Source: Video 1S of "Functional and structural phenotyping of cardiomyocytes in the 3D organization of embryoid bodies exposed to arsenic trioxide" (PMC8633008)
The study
The authors differentiate R1 mouse embryonic stem cells into embryoid bodies, 3D multicellular masses that include perinatal-like cardiomyocytes among other cell types. From day 15 they add arsenic trioxide (0.1, 0.5 or 1.0 µM) for 72 h and examine contractile activity and cell structure.

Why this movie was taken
It is the control (CTR) sample, given the NaOH vehicle without arsenic for 72 h and due for filming at day 18; companion videos show the three doses. Living embryoid bodies on a gelatin-coated glass-bottom dish were filmed at 37 °C and 5% CO2 in a Nikon BioStation IM. It is a single greyscale transmitted-light view, apparently phase contrast, with no fluorescent marker. In such videos the authors track 12 points placed on cardiomyocytes to calculate motion. No clock or scale bar is visible in the first and last frames, and the frame interval and scale are not stated.

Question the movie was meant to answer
What movement, if any, does the untreated tissue show, where in the field, and with what rhythm and extent?

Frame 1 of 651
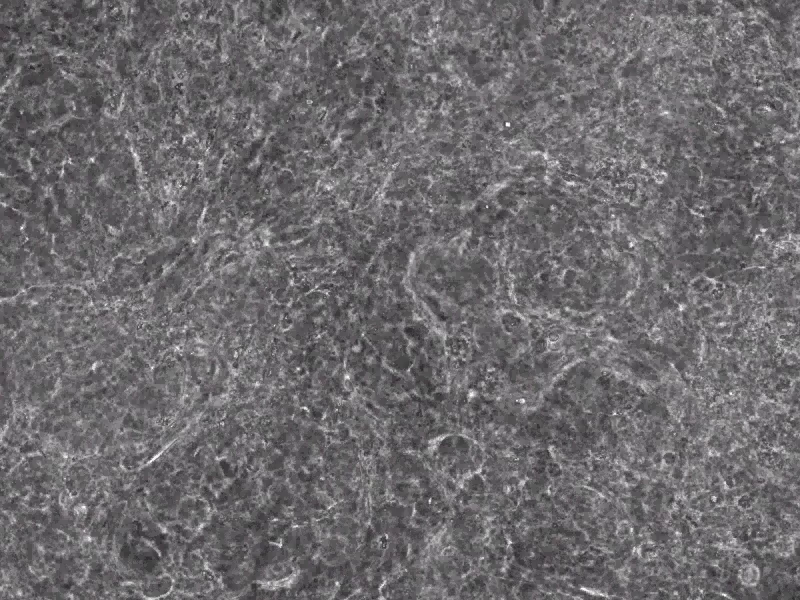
The embryoid body has spread on gelatin into a dense, multilayered tissue, in which mouse stem cells have differentiated into several lineages, cardiomyocytes among them. In such cultures, immature cardiomyocytes typically beat without a nerve supply. Pacemaker-like cells depolarise spontaneously, gap junctions pass the action potential on, and calcium entry with release from the sarcoplasmic reticulum lets myosin pull on actin in the sarcomeres. The contracting cells then tug on non-muscle neighbours through adhesions and matrix, so tissue displacement reports both active shortening and passive dragging. This control, given only vehicle, sets the baseline rhythm and extent of movement against which arsenic, which is known to disturb cardiac ion channels and calcium handling, can be judged.

The tissue here is confluent, with no gaps or widespread rounding and blebbing that would suggest mass death. Cells and fibres line up in oblique bands on one side of the field, while beside them curved borders enclose rounded cell groups, perhaps nodules or small cavities; smaller ring-like outlines may be vesicles or cysts. Contrast comes from differences in refractive index, so it cannot identify cardiomyocytes, and striations are not resolved. One still frame also cannot show whether the tissue is contracted, relaxed or quiescent; only displacement that recurs and reverses will reveal beating.

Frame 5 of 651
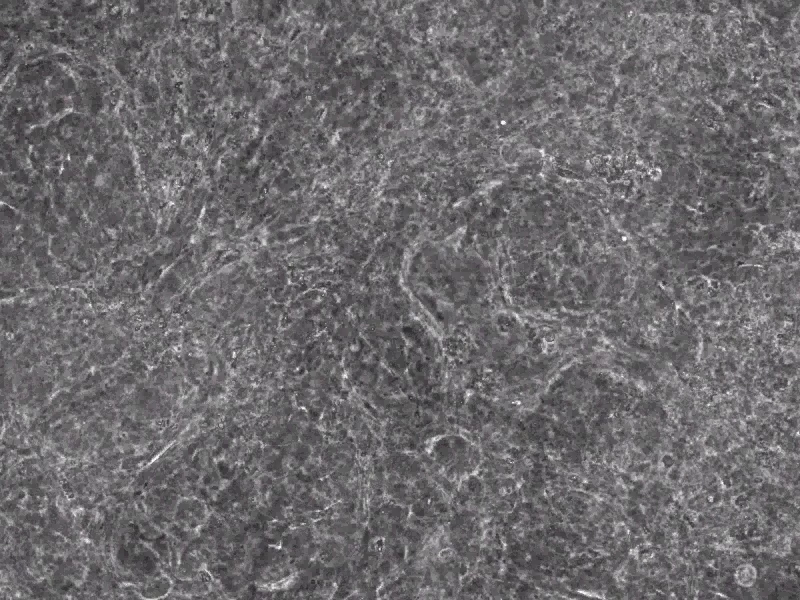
The tissue is moving under internally generated force: within four frames the rounded cell groups and their curved borders shift toward the oblique bands, and the bands move too, by about a third as much as the tissue at the groups' far rim. Stage drift would carry everything equally, so the tissue between them must be deforming. Refractile granules around the groups move by different amounts and in different directions, and the tissue on the groups' two flanks spreads apart; one granule at the far rim travels farthest, with most of its displacement already complete by frame 4. That rim also loses contrast, perhaps because multilayered tissue tilts or moves in depth as it changes tension.

This fits one phase of a beat. Spreading would suit the release of tension as calcium is cleared and actin and myosin disengage, though contraction elsewhere could also pull the tissue this way. The bands may move less because they hold fewer contractile cells or are anchored more firmly to matrix and substrate. The moving cell groups need not be the motor, as their neighbours could be pulling them. Without a return stroke, neither beating nor its rhythm is established yet.

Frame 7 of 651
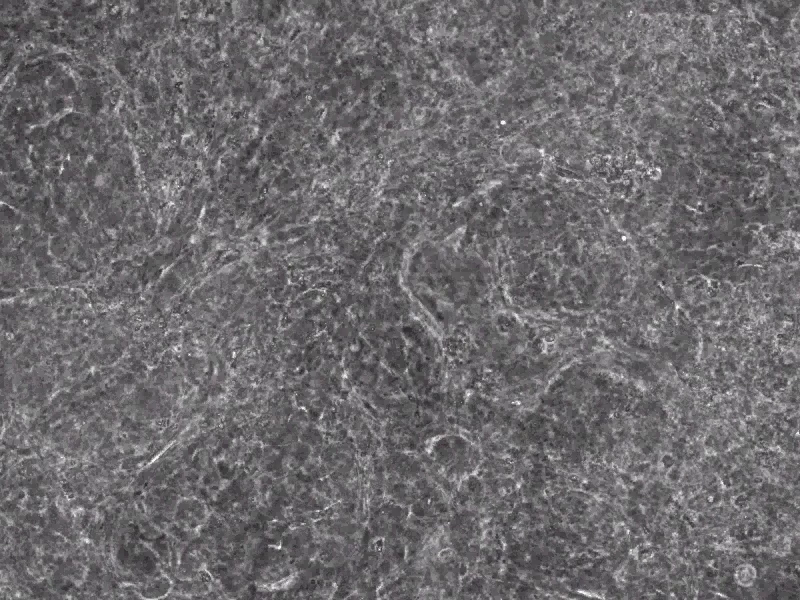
The tissue has stopped moving and is holding its new position: the rounded cell groups, their curved borders and the refractile granules around them sit essentially where they were two frames ago, including the far-rim granule that had travelled farthest. Slight sharpening of texture there comes without measurable displacement, so it is not evidence of further shortening.

A quick shift followed by a pause suggests a discrete mechanical event rather than steady creep or cell migration. Two states could explain the hold. Cardiomyocytes may be near peak contraction, with calcium still high enough for myosin cross-bridges to balance the elastic pull of matrix and neighbours. Alternatively, the earlier shift was relaxation, and the cells are now at rest, with calcium pumped back into the sarcoplasmic reticulum. A prompt return would favour the first; a long pause before the reverse stroke would favour the second. No return stroke has appeared, so rhythm remains unknown.

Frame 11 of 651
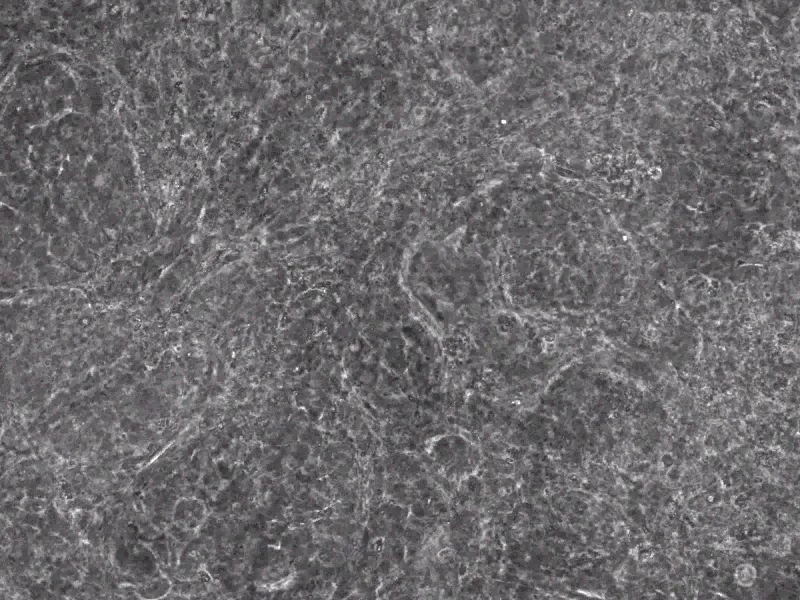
The tissue rests through frame 9, then begins to move again at frame 11. The cell groups and their curved borders are still essentially in place, but the far-rim granule has edged away from the bands, by about a sixth of its earlier shift. At the same time the tissue across the bands, at the edge farthest from the groups, is drawn slightly the opposite way, so more than one pull may be acting on the sheet.

The hold outlasted the earlier shift, and the movement that ends it heads back toward the first frame's position. Both points favour rest, with the earlier shift having been a relaxation stroke. In resting cardiomyocytes, SERCA and sodium–calcium exchange keep cytosolic calcium low, so troponin–tropomyosin blocks myosin from actin while pacemaker-like cells drift back toward threshold. The new movement is probably the first shortening as calcium rises again. It is still small, so a larger stroke and a return are needed to confirm a beat, and rhythm is undetermined.

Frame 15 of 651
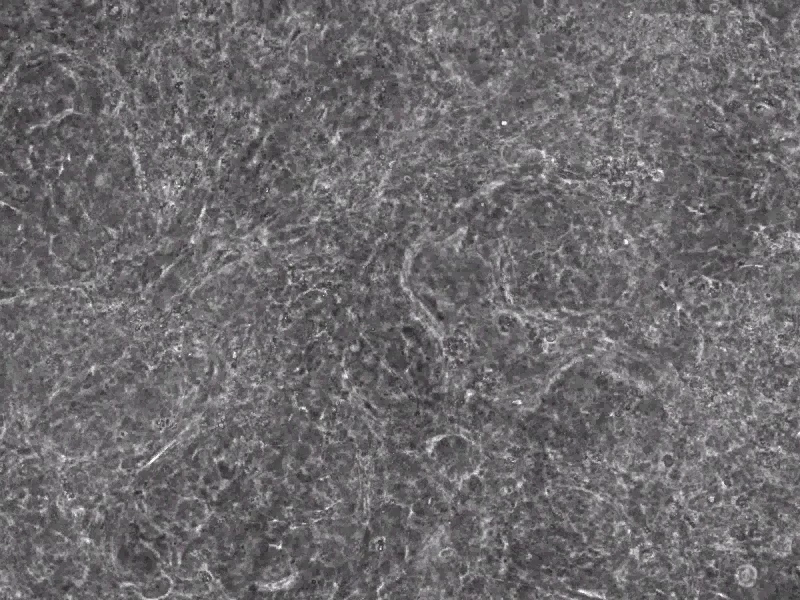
The tissue now makes a full out-and-back stroke, the first good evidence in this movie of a beat. Having just begun to stir at frame 11, the rounded cell groups and their curved borders jump away from the oblique bands almost at once, and by frame 15 most of the displacement has been recovered. The far-rim granule again moves farthest and keeps a little under half of its displacement, while the bands follow by about a third of its travel.

The long hold was therefore probably rest, and the opening shift a relaxation. An abrupt departure and prompt return fit coupled cardiomyocytes firing nearly together: calcium release quickly engages myosin, then SERCA and sodium–calcium exchange clear calcium while stretched matrix and neighbours recoil. At full displacement the far rim's outline sharpens as its granule dims, probably because the tissue also tilts through focus.

The tissue on the two flanks of the groups draws together, and the far rim moves more than the tissue outside it. That suggests shortening across and just beyond the groups, although passive folding could contribute and no motor cell is identified. The tissue was displaced at both frame 1 and frame 12, hinting at a beat about every 11 frames; regularity needs further strokes.

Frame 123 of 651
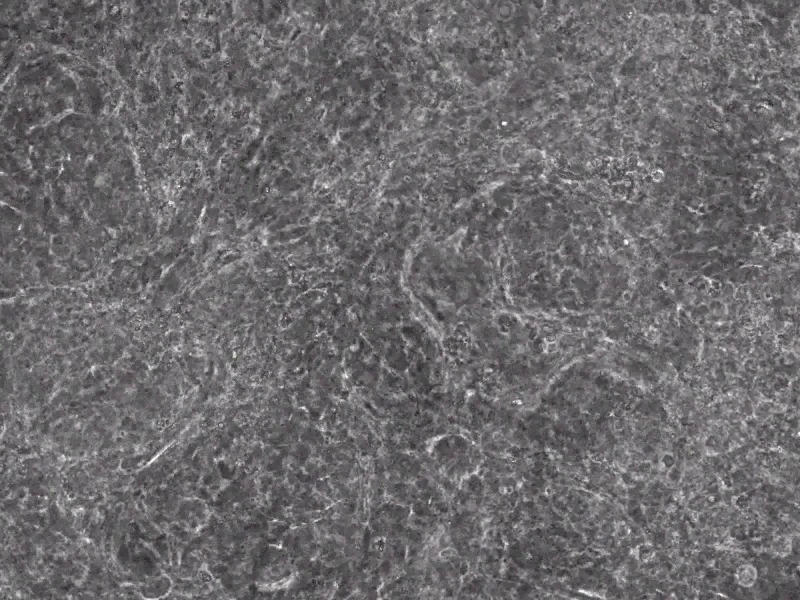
The tissue is still beating, so the single stroke seen earlier was part of recurring activity. Eight more strokes follow, at intervals of roughly 11–15 frames and about 13.6 on average. At frame 109 the rounded cell groups are already recoiling; they are back by frame 111 and rest through frame 119. The next stroke starts at frame 121 and is again in recoil by frame 123, so its peak lasted only a frame or so between.

A rest longer than the stroke fits pacemaker-like cells slowly approaching threshold while the other cardiomyocytes relax and SERCA refills the sarcoplasmic reticulum. Gap junctions probably then spread the next action potential, faster than this sampling resolves.

A second, smaller pull also recurs in the tissue across the bands, directed away from the cell groups, clearly at about frames 71, 99 and 113. It trails the main stroke by about 3 frames at first and 6 later, so it is probably not simple rebound. A separate cardiomyocyte cluster near or beyond that edge, weakly coupled to the main one, would explain it. The far-rim granule still travels farthest and the groups return to one resting place, so no contracture is evident.

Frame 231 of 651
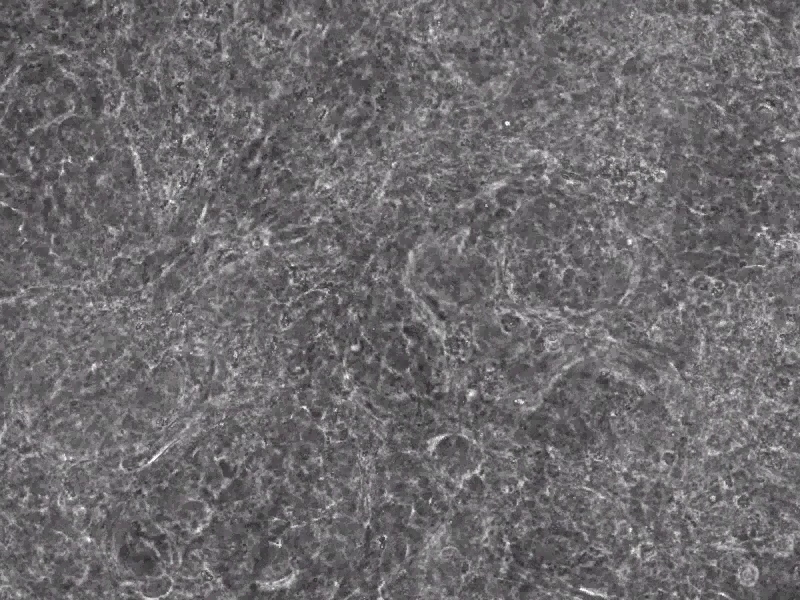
The tissue keeps beating without visible remodelling: eight strokes since frame 123 are spaced about 12–15 frames apart, averaging close to 14. At frame 217 the rounded cell groups are at full displacement; they are essentially back by frame 219, stay near rest through frame 229, then are on the outward limb of the next stroke at frame 231. Because frame 231 is not yet at its peak, this last interval is nearer 15 frames. Its smaller displacement reflects phase, not weaker contraction; full strokes at frames 149, 203 and 217 match in extent.

Again, a short stroke and long rest fit calcium being cleared well before the next depolarisation. As the stroke develops, the far rim sharpens and its granule dims, supporting a repeatable out-of-plane tilt, and preserved outlines suggest elastic recoil.

The small opposing pull across the bands persists, for example at frames 129, 213 and 229. It now comes just before the main stroke, whereas at frame 129 it came well after one. A timing that slides in this way argues against a wave passing at fixed delay and favours a second, loosely coupled pacemaking cluster, though no electrical signal is recorded.

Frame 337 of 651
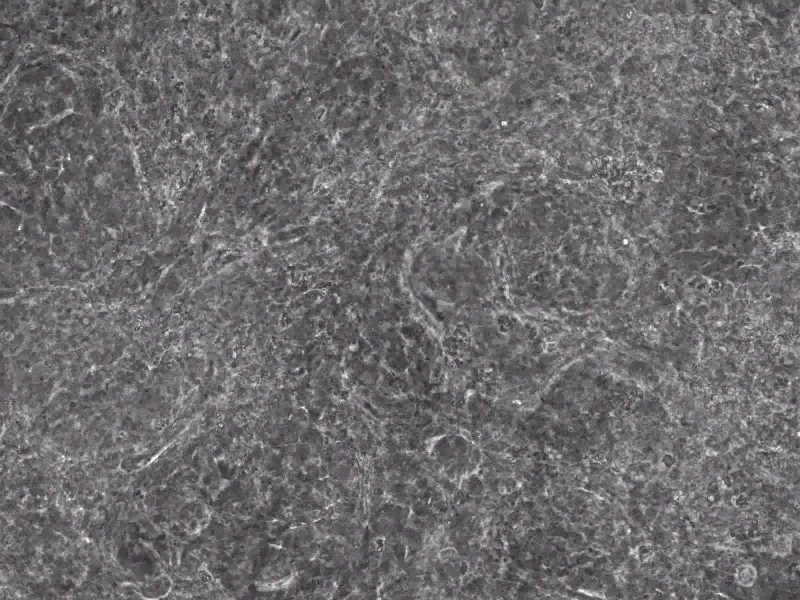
The tissue is still beating, with no visible remodelling over the seven strokes since frame 231, but its pace has eased from about 13.7 to about 15 frames per beat. The cell groups relax after a stroke at frame 319, rest from frame 323 through frame 332, start to move at frame 335 and are clearly displaced at frame 337. That last interval is about 17 frames, the longest so far. Slower diastolic depolarisation in pacemaker-like cells would lengthen it, but ordinary beat-to-beat variation in reaching threshold could do the same.

The far-rim granule is displaced less than at frame 231, in a different direction, and the rim is blurred rather than sharp. Its path explains this: in earlier beats it goes out straight away from the bands and comes back along a separate, more sideways path, and frame 337 lies on that return path. The peak therefore fell between frames 335 and 337, and the cells are already relaxing, so a small displacement here is not evidence of a weak contraction.

The opposing pull across the bands continues, again shortly before the main stroke at frames 255 and 299. Preserved borders suggest that adhesions and matrix bear the repeated load elastically, with no sign of sustained contracture.

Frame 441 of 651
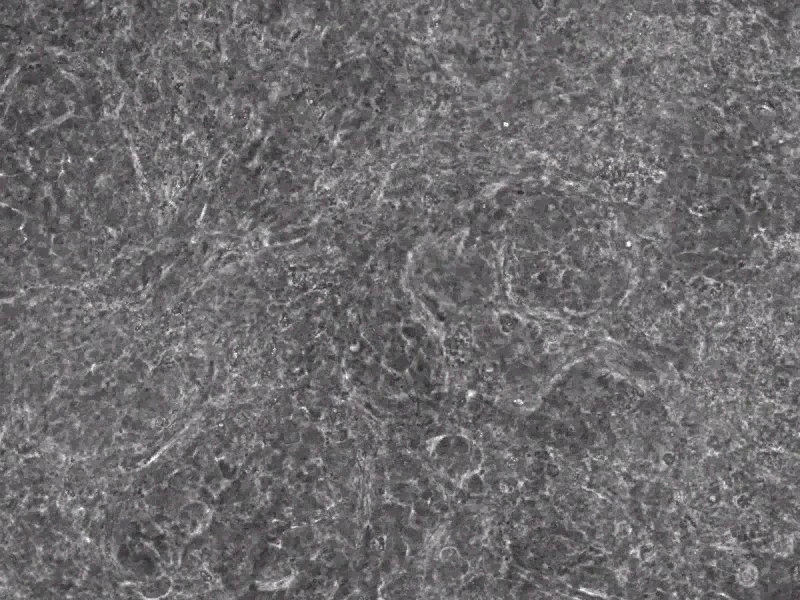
The tissue is still beating about 100 frames on, with its architecture intact; the seven intervals since frame 336 range from about 12 to 17 frames and average just under 15. The cardiomyocytes finish a stroke at frame 425, rest from frame 427 through frame 436, then at frame 439 the rounded cell groups are fully pulled away from the oblique bands. By frame 441 they have begun to recoil along the same sideways return path. Frame 439 matches earlier full strokes in extent, so frame 337 did not mark a decline in contraction.

The last interval is about 15 frames, and the last three are all near 16. The pace since about frame 260 is therefore slightly slower than early in the movie, perhaps because diastolic depolarisation in pacemaker-like cells has slowed, but the spread between single beats is as large as the shift.

The opposing pull across the bands recurs before the main stroke at frame 387 but after it at frames 413 and 427, so the two contractions keep similar rates without a fixed order. The rim sharpens during the stroke again, so the tilt repeats. Long rest at a stable position argues against diastolic calcium overload or sustained contracture, although calcium itself is not measured.

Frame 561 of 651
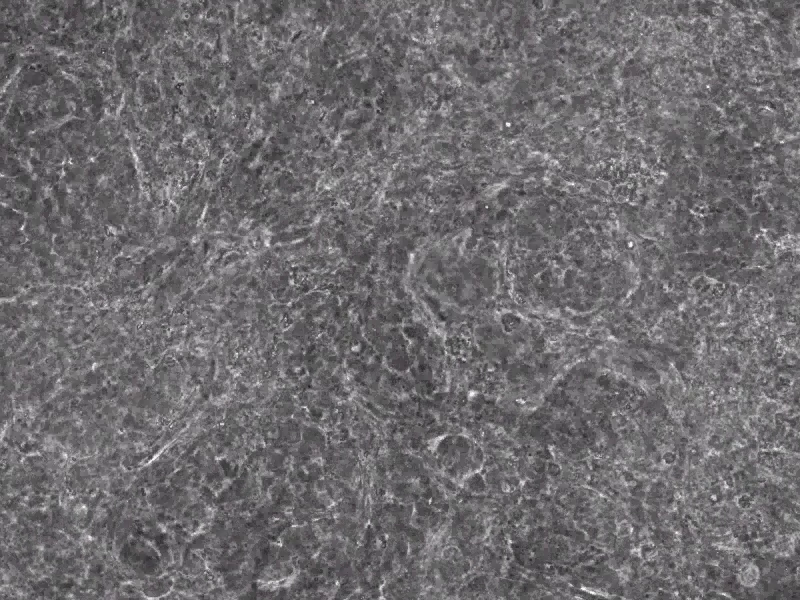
The cardiomyocytes keep beating, but one beat comes early: after the stroke at frame 509 the tissue returns fully to rest, then contracts again at frame 517, only 8–9 frames later. The next stroke follows at frame 533, about 15–16 frames on, with no compensating pause, as expected if the early beat reset the dominant pacemaker. Captured on its outward limb, the early stroke matches other beats at that phase, so the sarcoplasmic reticulum had probably refilled enough. A faster competing pacemaker, a delayed afterdepolarisation or ordinary jitter could each produce it. The opposing pull across the bands occurs at frames 511 and 525, before and after, so it offers no clear trigger.

Regular strokes then resume. The groups are displaced at frame 547, nearly back by frame 549, rest through frame 556, begin moving by frame 559 and reach a matching position at frame 561, about 14 frames apart. The far-rim granule first moves straight away from the bands, with its rim blurred, then swings sideways as the rim sharpens, and it returns by a different route. Separate outward and return paths suggest that differently oriented cells or layers shorten and relax in sequence, though viscous shear could also open the loop. The preserved borders show no remodelling.

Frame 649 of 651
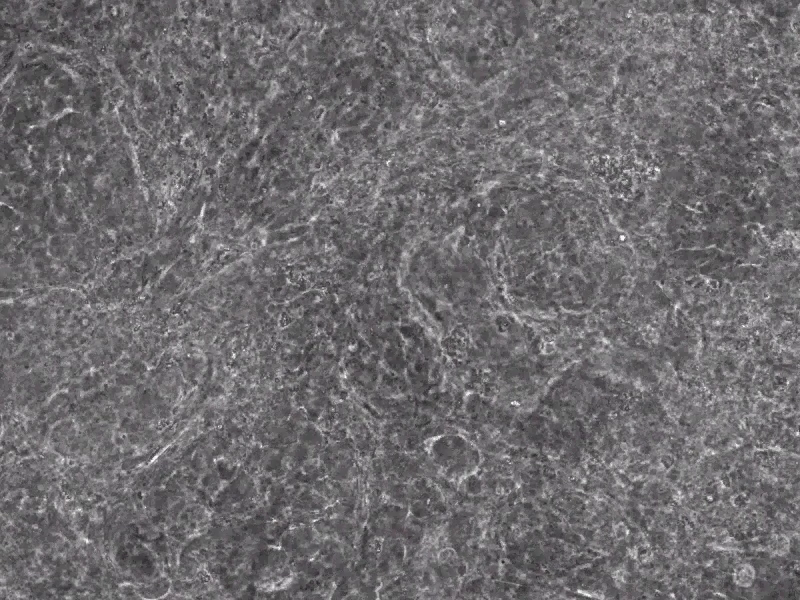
The cardiomyocytes complete five more beats, about 13–17 frames apart, and are resting again by frame 649, so the untreated tissue keeps contracting to nearly the end of the movie. By frame 635 the far-rim granule has moved straight away from the oblique bands. By frame 637 it is already past its peak and on the sideways return path, with the rim sharp, and it is nearly home by frame 640. The outward and return paths are clearly separate in beat after beat, supporting a reproducible sequence of tension, relaxation and shear within the layers.

The next stroke has not visibly begun 14 frames after frame 635, so this cycle is longer than 14, as the previous one of about 17 frames was. That fits variation in reaching threshold, not demonstrable progressive slowing. Full strokes at frames 573 and 619 are close to frame 561 in extent, and the groups regain their resting arrangement.

During the final rest, at frame 647, the tissue across the bands is again pulled the opposite way while the groups stay nearly still, so a second contraction continues with its own timing. The control baseline is a short stroke spread across the whole field and strongest at the far rim, with long rests and no visible contracture; the motor cells remain unidentified.

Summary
The embryoid body behaves as spontaneously beating tissue with one dominant rhythm and a second, weaker pull. Pacemaker-like cells probably reach threshold on their own, gap junctions spread the action potential, and calcium lets myosin shorten the cardiomyocytes. These cells drag their neighbours through adhesions and matrix, then calcium clearance and elastic recoil restore them. None of these molecular steps is imaged here.

The movie opens with the tissue displaced; it relaxed by frame 5, rested, began to stir at frame 11 and made a full out-and-back stroke at frames 12–15. About 46 strokes occur from start to end, roughly 14 frames apart on average. Full strokes keep the same extent early, midway and late. One beat came early, at frame 517, only 8–9 frames after the last. Cell groups and bands kept their arrangement, with at most a very slight shift in resting position, so there was no visible contracture or major remodelling.

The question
Yes, the untreated tissue beats. The movie answers clearly whether and where it moves, and partly with what rhythm and extent. Movement spreads across the whole field but is graded: it is greatest at the far rim of the rounded cell groups, while the bands and the groups' near border move about 30–40% as far. The far-rim stroke is about 1.2% of the field's width; without a scale it cannot be given in micrometres. Tissue on both flanks draws together during a stroke. Earlier work on mouse embryoid bodies likewise saw contraction of the whole cell mass in vehicle controls (PMC4597215).

Rhythm is sustained but uneven: most intervals are 11–17 frames, averaging about 13.7 until frame 231 and about 15 from there to frame 441. Without a frame interval, this cannot become beats per minute. Each stroke lasts about 4–6 frames, leaving a longer rest. The motor cells and their force remain unidentified.

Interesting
First, the tissue across the bands is pulled away from the cell groups in a separate small movement, also about every 14 frames (for example frames 113, 213, 255, 299, 387, 511 and 647). It sometimes precedes and sometimes follows the main stroke, so it is neither a fixed-delay wave nor simple rebound. A second cardiomyocyte cluster, weakly coupled, is the likeliest cause; cultured heart cells in good contact tend to synchronise (PMC517946). Confidence is high in the movement, moderate in the cause. Wide-field voltage or calcium imaging would test it.

Second, the early beat at frame 517 began from full rest and was not followed by a compensating pause. It could reflect a competing pacemaker, a delayed afterdepolarisation or jitter. Confidence in the beat is high, in its cause low; voltage and calcium imaging of every beat would distinguish them.

Third, the far-rim granule moves straight away from the bands, then swings sideways and returns by another path, in beat after beat. Differently oriented layers may shorten and relax in sequence, or viscous shear may open the loop. Confidence in the loop is high, in its cause low. Fast volumetric calcium imaging with displacement tracking could test it, and staining for troponin and connexin 43 would help locate the motor cells.

